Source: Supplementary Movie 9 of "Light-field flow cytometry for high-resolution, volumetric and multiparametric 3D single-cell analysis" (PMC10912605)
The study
The authors build an imaging flow cytometer in which a microlens array records several views of a flowing cell in one camera exposure, and a 3D volume is computed from them. They test it on beads and on several cell types, including Jurkat cells (a human T lymphocyte line) given staurosporine, a kinase inhibitor widely used to induce apoptosis.

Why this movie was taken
It is the no-treatment condition of the staurosporine series; companion movies show 30 to 300 min of treatment. Magenta is mitochondria (MitoTracker Deep Red, 680 nm); cyan is the nucleus (SYTO16, 516 nm). The methods say cells were stained, then fixed, so movement through the box is carriage by the flow. One panel: a reconstructed volume in a wire-frame box, with X, Y, Z axes. The camera ran at 200 frames per second (5 ms per frame); the two colours appear to be taken in alternating frames. The printed clock runs from 0.000 to 0.205 s. Scale bar 32.5 µm (500 voxels).

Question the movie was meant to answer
What are the 3D shape and arrangement of the nucleus and mitochondria in untreated flowing Jurkat cells?

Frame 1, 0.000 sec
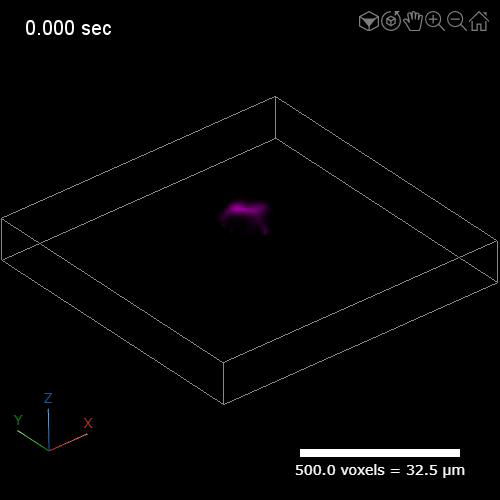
The system is a Jurkat cell, a human T lymphocyte line with a large nucleus and only a thin layer of cytoplasm, so its mitochondria have to fit into the narrow space around the nucleus. In living T cells, microtubules and motor proteins position these mitochondria, often gathering them near the centrosome, where they supply ATP and buffer calcium. They also hold the switch for intrinsic apoptosis: staurosporine is known to drive Bax/Bak to permeabilise their outer membrane, releasing cytochrome c and activating caspases, which leads to nuclear condensation and fragmentation. This untreated sample provides the baseline for judging that remodelling. MitoTracker Deep Red enters live mitochondria largely according to membrane potential and is mostly retained on fixation, so the cell preserves its arrangement from before fixation rather than responding now.

In this first volume, the mitochondria of one cell form a continuous arched mass about 10 µm across, densest along one side with two fainter arms curving away. The arms partly enclose a dark hollow, probably the space occupied by the nucleus, but SYTO16 is not visible yet, as expected if the dyes are recorded in alternate frames. The asymmetry suggests a polarised, perinuclear cluster, though a single projected view cannot exclude weaker mitochondria elsewhere.

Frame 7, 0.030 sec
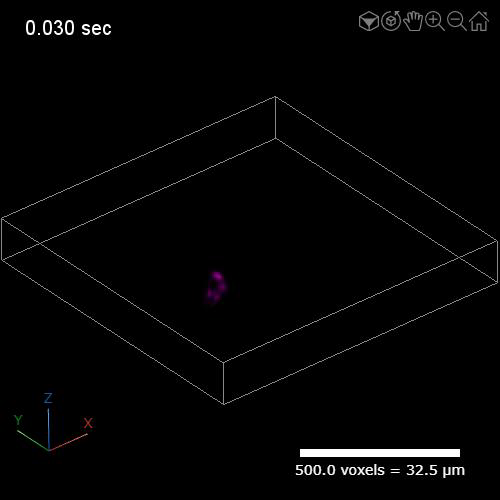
The fixed cells are not remodelling over these 30 ms; the flow is carrying them along the box's X axis, so one cell can be caught several times. From 0.010 to 0.025 s, mitochondria and nucleus alternate along one line, each dye moving about 21–25 µm between its two views, so these four volumes probably show one cell. The first arch and the broad nucleus 5 ms later, about 8 µm across with a bright rim, may be another pair.

That cell's mitochondria appear as a few separate foci, then as a granular cluster about 9 µm across. A fixed cell cannot change in 10 ms, so the difference lies in viewing or reconstruction.

Its SYTO16 is compact, about 4 by 3 µm with a faint second spot, then two small bodies. Untreated cultures usually contain a few dying cells, and condensed, split chromatin would fit spontaneous apoptosis. The mitochondria carried with it make free debris less likely, but a display cutoff hiding dim chromatin could look the same.

A new cell now enters upstream as a small beaded mitochondrial ring, roughly 4 by 6 µm, suggesting perinuclear packing.

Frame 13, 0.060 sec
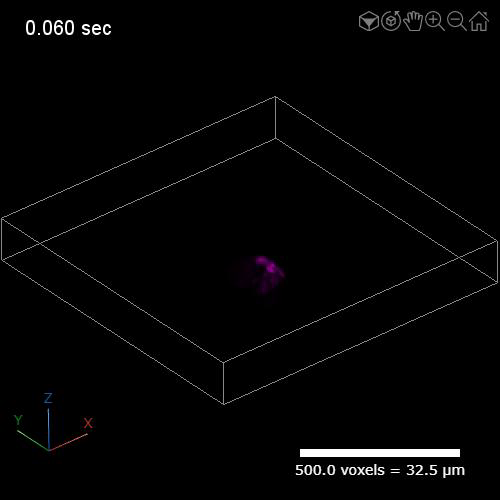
These untreated Jurkat cells keep large, single nuclei, as expected when caspases have not dismantled them. Three SYTO16-stained nuclei are broad domes about 7–10 µm across, with mottled interiors in two and no detached fragments. Open and compact chromatin could produce the mottling, although SYTO16 also binds RNA. All three are brightest toward the same face of the volume, which unrelated, freely rotating cells should not share, so uneven reconstruction is now likelier than peripheral heterochromatin for much of that rim.

The second dome probably returns 10 ms later, about 22 µm farther along X, tapering to a bright tip. A fixed nucleus cannot condense in that time, so the tip reflects viewing or reconstruction. Between the two views its mitochondria form a faint ring with one dense focus and a side extension.

The third dome is followed by bright mitochondrial foci at one edge with dimmer strands fanning away, one step along X and so probably in the same cell. This fits organelles gathered on one side, perhaps near the centrosome, which is unlabelled.

Consecutive SYTO16 volumes break the alternation twice, each time at a jump to another cell; within each track the dyes still alternate.

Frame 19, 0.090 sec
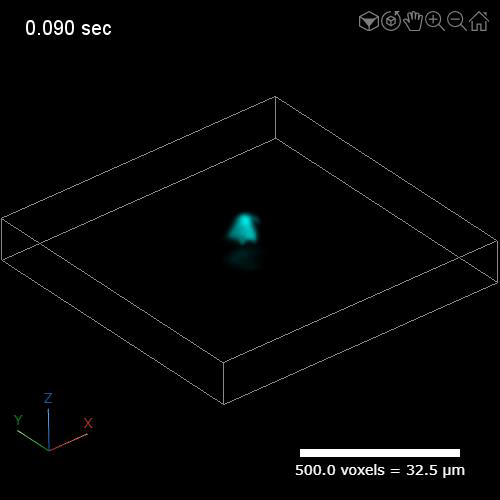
Several different fixed Jurkat cells pass through, and none shows clear apoptotic nuclear break-up. SYTO16 shows a rounded nucleus about 8 µm across with a mottled interior, probably the last dome again about 22 µm along X, then two nuclei with one bright end, and now a bell-shaped one about 7 µm wide. The faint patch beneath this nucleus could be mistaken for a fragment, but the rounded nucleus has a similar one, so it is more likely a reconstruction echo.

One cell's mitochondria form an elongated mass with a small focus at one end, followed by a nucleus a step along X. Another cell is probably caught three times: nucleus, a dim, C-shaped mitochondrial shell roughly 13 µm across, and the bell-shaped nucleus, all on one line along X. Mitochondria are therefore likely to wrap this nucleus, although the shell's lower part may be an echo that enlarges it.

Off-centre signals in both dyes tend to fade outward from the middle of the volume. Optics could therefore explain some of the mitochondrial asymmetry and nuclear tapering, weakening the earlier suggestion of centrosomal clustering.

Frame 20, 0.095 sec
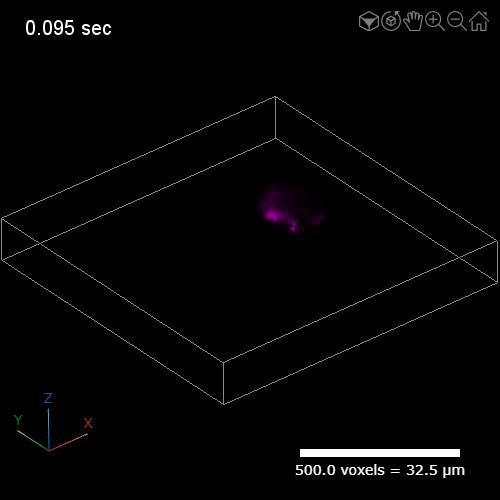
The mitochondria of this untreated cell are unevenly packed: one dense focus about 3 µm across, a short chain leading to a smaller focus, a weaker outlying spot, and a dim dome-shaped haze beside them, together about 13 µm across. The chain could be a stretch of tubular network, with its foci marking bundled or overlapping mitochondria. Locally higher membrane potential could also concentrate more MitoTracker there before fixation.

The dense focus lies on the side nearer the middle of the volume, so optical fall-off could explain its brightness. A smooth fall-off would not easily produce the separate spots, so some of this granularity is probably real. That matters because staurosporine engages a Bax–PGAM5L–Drp1 complex in colon-cancer cells, part of the fission machinery (PMC4745779): punctate mitochondria alone would not show a drug response if untreated or fixed cells already contain them.

The haze may be peripheral mitochondria or blur. The bell-shaped nucleus lay about 8 µm upstream along X, and the earlier shell lay on the same line, so all three probably belong to one cell. The shell and this pattern then differ because of viewing or reconstruction, since a fixed cell cannot rearrange its mitochondria in 10 ms.

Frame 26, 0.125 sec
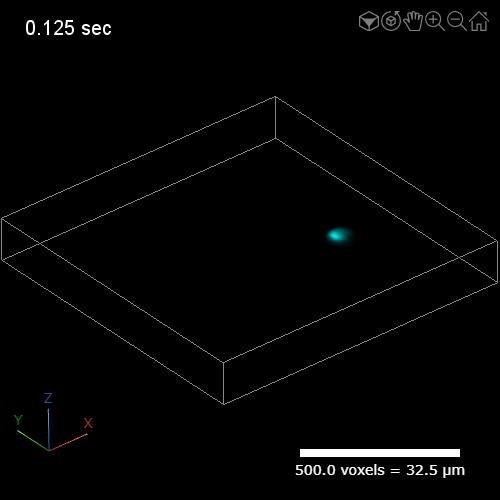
One fixed Jurkat cell is now probably being carried through the volume in five successive views, so its nucleus and mitochondria can be paired. From 0.105 s, SYTO16 and MitoTracker alternate and advance along one line parallel to X, about 31 µm in projection over 20 ms, the longest track so far.

The single nucleus, about 7 µm wide in its first two views, lies alongside a mitochondrial arch roughly 8–10 µm across, consistent with organelles packed into thin cytoplasm around it. Their offset of about 2 µm could be real or imperfect colour alignment.

The nucleus now looks condensed, about 5–6 by 4 µm, but a fixed cell cannot undergo pyknosis in 10 ms. The brightest side of both structures switches from leading to trailing across mid-volume. Tumbling is possible, but optical fall-off explains both dyes better, further weakening condensation as the reading of earlier small or tapered nuclei.

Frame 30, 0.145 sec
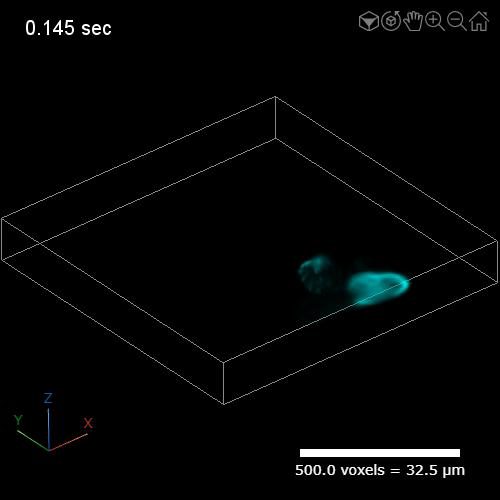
These untreated Jurkat cells show no convincing apoptotic break-up here. At 0.130 s SYTO16 appears as two dim pieces against the far edge of the volume, about 15 µm beyond the last single nucleus, or two of its steps. They are probably that nucleus cut off as it leaves, so this splitting is not evidence of fragmentation.

SYTO16 now shows two nuclei about 13 µm apart in projection: one elongated, about 13 by 7 µm, with a continuous outline, and a dimmer, mottled one about 8 µm across. Caspase-driven fragments are typically small, dense and bright, so two neighbouring cells or a doublet are more likely. The larger nucleus could reflect higher DNA content, an irregular shape, or overlap and blur.

Just before this, mitochondria appeared as a beaded row about 9 µm long, then as a smoother dome about 11 µm across. That dome and the large nucleus may belong to one cell carried about 13 µm in 5 ms. The beaded row lies one similar step upstream, but its different shape could mean another cell.

The large nucleus is brightest on its outward end, so outward optical fall-off cannot explain every asymmetry.

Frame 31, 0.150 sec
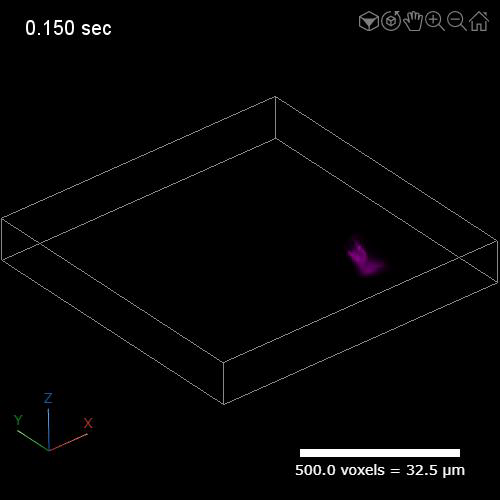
The mitochondria of one untreated cell are again gathered on part of its circumference: MitoTracker marks a bent mass about 9 µm across, with one arm splitting into fine strands and the other merging into a smooth patch. The strands could be tubules running side by side; the smooth arm could be packed or out-of-focus mitochondria. The angle between the arms is dark and could hold part of a nucleus, as expected where cytoplasm is thin, but SYTO16 is not shown to test this.

This mass lies about 10 µm downstream of the dimmer, mottled nucleus of the previous volume, within about 15° of the X line along which earlier cells were carried, so both probably belong to one cell. The pairing is tentative, since with only two views the step cannot be checked against a second nucleus.

The larger nucleus has no visible mitochondrial partner now. Its cell may have left the detectable region, so this absence is not evidence of lost membrane potential.

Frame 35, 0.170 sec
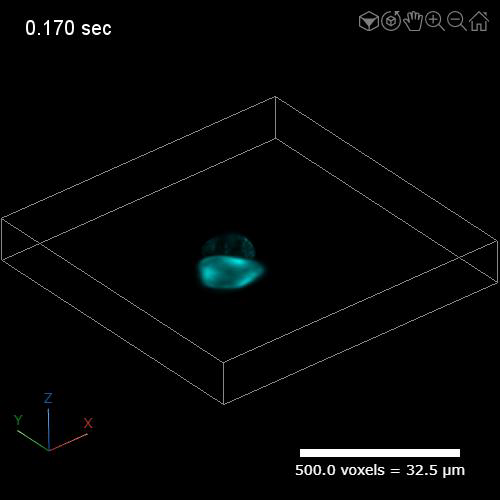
Two more fixed Jurkat cells appear to pass through, each seen first by its mitochondria and 5 ms later by its nucleus. The first nucleus lies about 11 µm downstream of its mitochondria, roughly along X. In the second cell SYTO16 shows a stack, and the upper dome, not the lower body, lies about 11 µm along that line.

The first cell's mitochondria form an arched shell about 9 µm across, with separate foci toward its interior; its nucleus is about 8 by 6 µm. The second cell's form a granular hook about 11 µm long. Both arches could hold a nucleus, consistent with packing into thin cytoplasm.

The three off-centre signals are brightest toward mid-volume, whereas the current lower body, near the middle, is bright at both ends. That again favours optical fall-off over polarity or local condensation.

The lower body is smooth, about 13 by 7 µm, beneath the dim, mottled dome. If the dome marks the nucleus, the body about 6 µm under it could be a depth-reconstruction echo; a second cell or part of one large nucleus remains possible. Neither part resembles small, dense apoptotic fragments.

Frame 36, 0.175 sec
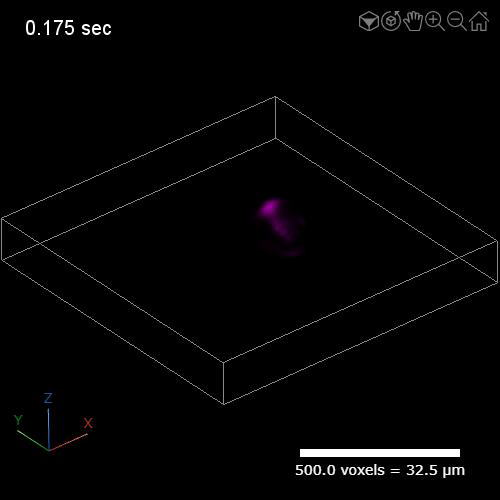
The mitochondria of this untreated cell are packed mainly at one end: MitoTracker marks a dense cap about 5 µm across, a smooth band tapering from it for about 8 µm, and a faint patch beyond a dark gap. Clustering near the centrosome could produce such a cap, with the band a mitochondrial bundle or an edge-on layer around an unseen nucleus. Locally higher membrane potential before fixation could also add to the cap's brightness.

The cap looks no nearer mid-volume than the dimmer parts, so simple outward optical fall-off explains this asymmetry less well, although depth is ambiguous in projection. The band's smoothness could be blur and does not show fused mitochondria.

These mitochondria lie about 22 µm along X from the granular hook seen 10 ms earlier, and the dim nuclear dome falls almost exactly midway between them. One cell has therefore probably been caught three times, with the dome marking its nucleus. The brighter body lies about 6 µm off that line, which favours a depth echo, although a neighbouring cell is not excluded. The hook and the cap then differ through viewing or reconstruction.

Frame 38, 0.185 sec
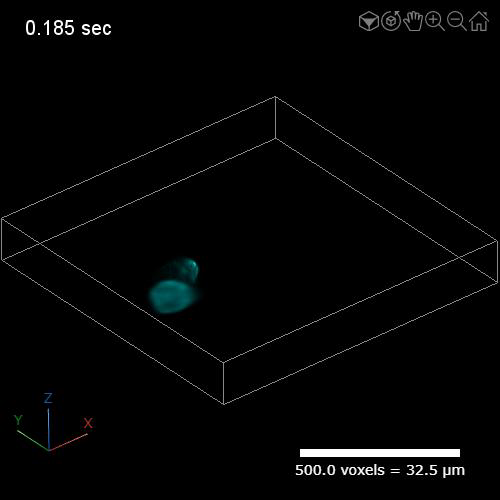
Untreated cells continue to differ in how their mitochondria fill the cytoplasm. After the single dense cap, MitoTracker marks a beaded crescent about 10 by 5 µm, with a fainter dome above it, near the +X edge of the volume. The beads could be separate organelles or thick parts of a network in a thin peripheral layer. The crescent lies about 13 µm along X from the cap, so one cell may have been carried there; a fixed cell cannot remodel in 5 ms, so tumbling, uneven reconstruction or a different cell must explain the new shape.

SYTO16 now shows what is probably a new arrival near the opposite edge: a smooth nucleus about 9 by 7 µm beneath a dimmer, mottled dome. Neither looks like small, dense apoptotic fragments. The dome's bright tip faces mid-volume, so it need not be condensed chromatin. The same stacked pairing, with a similar vertical spacing of about 6 µm, appeared in another cell at 0.170 s, and similar stacks occur in volumes of treated cells from the same study. That makes a depth echo likelier than two nuclei, though a doublet remains possible.

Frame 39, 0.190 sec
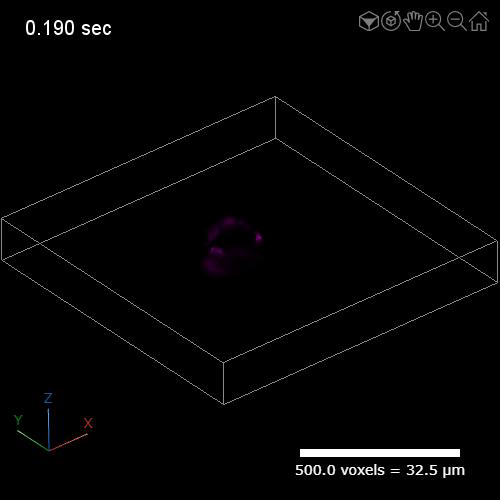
The mitochondria of this untreated cell wrap around what is probably its nucleus. MitoTracker marks a broken arch about 11 µm across, with three or four foci around a dark hollow of roughly 7 by 5 µm, close to the size of the mottled SYTO16 dome 5 ms earlier. The arch lies about 13 µm from that dome, roughly along +X, so one cell carried by the flow is the likely reading. The gaps could be real breaks or tubules too thin to detect.

A hazy patch lies about 6–7 µm beneath the arch, just as the smooth nuclear body lay beneath the dome. Matching stacks in both dyes fit either a doublet or a depth echo. If it is an echo, the dome with its finer texture, rather than the brighter body, is the better marker of the nucleus, as the track at 0.165–0.175 s also suggested.

The sharpest foci sit on opposite sides of the arch, arguing against a single centrosomal cluster. The weak signal alone does not show lost membrane potential.

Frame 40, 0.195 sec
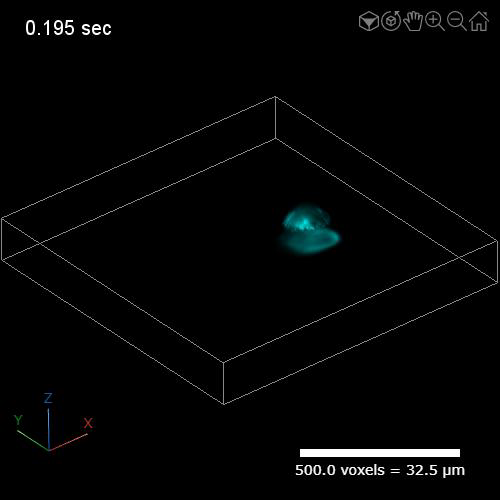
One fixed Jurkat cell has probably now been caught three times in transit: nucleus, mitochondria, then nucleus again. SYTO16 returns about 15 µm from the mitochondrial arch, roughly along +X, as another mottled dome over a smooth body. The stack recurring on one track strengthens the pairing, but a doublet or a depth echo would travel together in the same way.

The dome is now about 10 by 6 µm, larger than the hollow I matched to it. A fixed nucleus cannot swell in 5 ms, so changed visibility, tumbling or a different cell must explain this, and that size match was weak evidence.

The dome's brightest focus lies at its flat, serrated lower margin, more like a reconstruction boundary than a nuclear envelope. One nucleus divided in depth therefore becomes plausible. The dome is brighter toward mid-volume, but the body is brighter at its outward end, so simple fall-off cannot explain both. Neither part resembles small, dense apoptotic fragments.

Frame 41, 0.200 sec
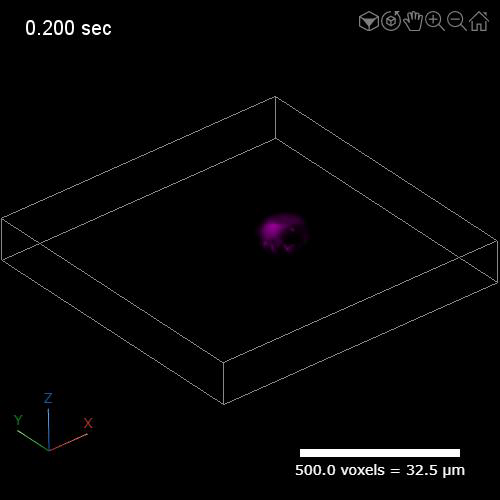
The mitochondria of an untreated cell again form a shell rather than filling the cell. MitoTracker marks a mass about 10 by 8 µm, with a smooth, dense patch on one side, a dim layer arching over a dark hollow, and small foci and short strands along the lower margin. The hollow is only about 4 µm across, too small for a whole Jurkat nucleus, so it probably shows part of the nuclear space or a gap in the network.

This is probably a different cell: the mass lies about 5 µm toward −X from the previous nucleus, whereas the tracked cell was moving roughly 13–15 µm per step toward +X. The tracked cell's mitochondria are therefore not seen here, and their absence does not indicate depolarisation.

The dense patch faces mid-volume, so fall-off may exaggerate it. The straight edges crossing the shell come from video compression, so they do not mark a boundary between organelles.

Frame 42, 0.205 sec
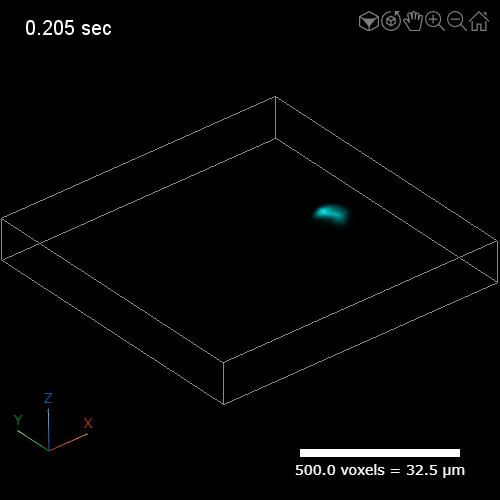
The last fixed cell probably shows its nucleus 5 ms after its mitochondria. SYTO16 appears about 10–11 µm along +X from the mitochondrial shell, matching earlier steps, so carriage by the flow explains the shift.

The nucleus is a single curved body, about 7 by 4 µm, without detached fragments. An indented nucleus is possible, and in other lymphocytes the centrosome often sits near such an indentation. However, a dim lower part lost to the display cutoff or reconstruction would give the same bean shape, so its small size does not establish condensation. It also exceeds the roughly 4 µm hollow, consistent with that hollow showing only part of the nuclear space. Both dyes are brightest toward mid-volume, so optical fall-off may contribute.

Across the movie, untreated cells show mostly unfragmented nuclei with mitochondria in arches or partial shells, often beaded. This baseline means neither beading nor one bright nuclear end alone would demonstrate a staurosporine response.

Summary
Jurkat cells are known to have a large nucleus and little cytoplasm, so their mitochondria must pack around the nucleus. The cells were fixed after staining, so the movie samples preserved cells carried by flow, and no cell responds during its 0.205 s.

MitoTracker marks an arched mass around a dark hollow at 0.000 s, a dense focus with a chain and haze at 0.095 s, a bent mass with fine strands at 0.150 s, and a broken arch with several foci at 0.190 s. SYTO16 shows mostly single, unfragmented nuclei about 7–10 µm across, with some larger (0.145 s), stacked (0.170–0.195 s) or small and curved (0.205 s).

Nuclei and mitochondria can often be paired, because the same cell recurs along +X in alternating dyes, roughly 7–15 µm per 5 ms in projection (0.010–0.025, 0.040–0.050, 0.055–0.065, 0.080–0.095, 0.105–0.125, 0.165–0.175 and 0.185–0.195 s). Most nuclei show no apoptotic break-up. One cell, at 0.010–0.025 s, has compact, split SYTO16 signal with granular mitochondria and may be dying spontaneously, although a display cutoff could mimic this.

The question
The movie answers this partly. Untreated nuclei are mostly single, rounded or dome-shaped bodies without small, dense fragments (0.060, 0.090 and 0.125 s). Mitochondria form arches or partial shells, often beaded and uneven (0.000, 0.150 and 0.190 s), and dark hollows suggest that they wrap the nucleus. The study's wide-field movie of untreated cells agrees: single nuclei about 8–12 µm across, some indented, with mitochondria in rings or one-sided clusters.

The arrangement is inferred from tracks, since the two stains never appear in one volume. The best evidence is at 0.105–0.125 s, and at 0.165–0.175 s, where the nuclear dome falls midway between two views of the mitochondria. Exact 3D shape remains unclear: there is one viewing angle, one cell's nucleus and mitochondria change apparent shape within 10 ms, brightness often falls away from mid-volume, and the lower part of stacked nuclei is probably a depth echo. The few cells shown cannot give population frequencies, and treated cells are not shown here.

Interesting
1. Mitochondria are beaded in untreated cells (0.095 and 0.190 s). The beads could be separate organelles, thick parts of a network, or fixation and reconstruction effects. I am fairly sure the signal is uneven, but unsure that the organelles are separate. Imaging the same cells by confocal before and after fixation, with TOM20 staining, would test this independently of membrane potential.

2. Mitochondria often gather on one side (0.000 and 0.150 s), perhaps near the centrosome. One-sided clusters in the wide-field untreated cells show that such gathering occurs without volume reconstruction. Confidence is lower for any one reconstructed cell, because brightness tends to lean toward mid-volume, and the foci at 0.190 s lie on opposite sides. Pericentrin labelling, nocodazole before fixation, and uniformly stained beads as an optical control would separate these explanations.

3. Nuclear size and shape vary, from about 13 by 7 µm (0.145 s) to a curved body of 7 by 4 µm (0.205 s) and a split signal (0.025 s). This could reflect DNA content, indentation, early death, doublets or display cutoff; confidence is low, since the nucleus tracked from 0.105 s shrinks in appearance within 20 ms. A quantitative DNA stain, lamin B1 labelling and cleaved caspase-3 staining, with doublets excluded, would distinguish cell-cycle stage, true indentation and early apoptosis.

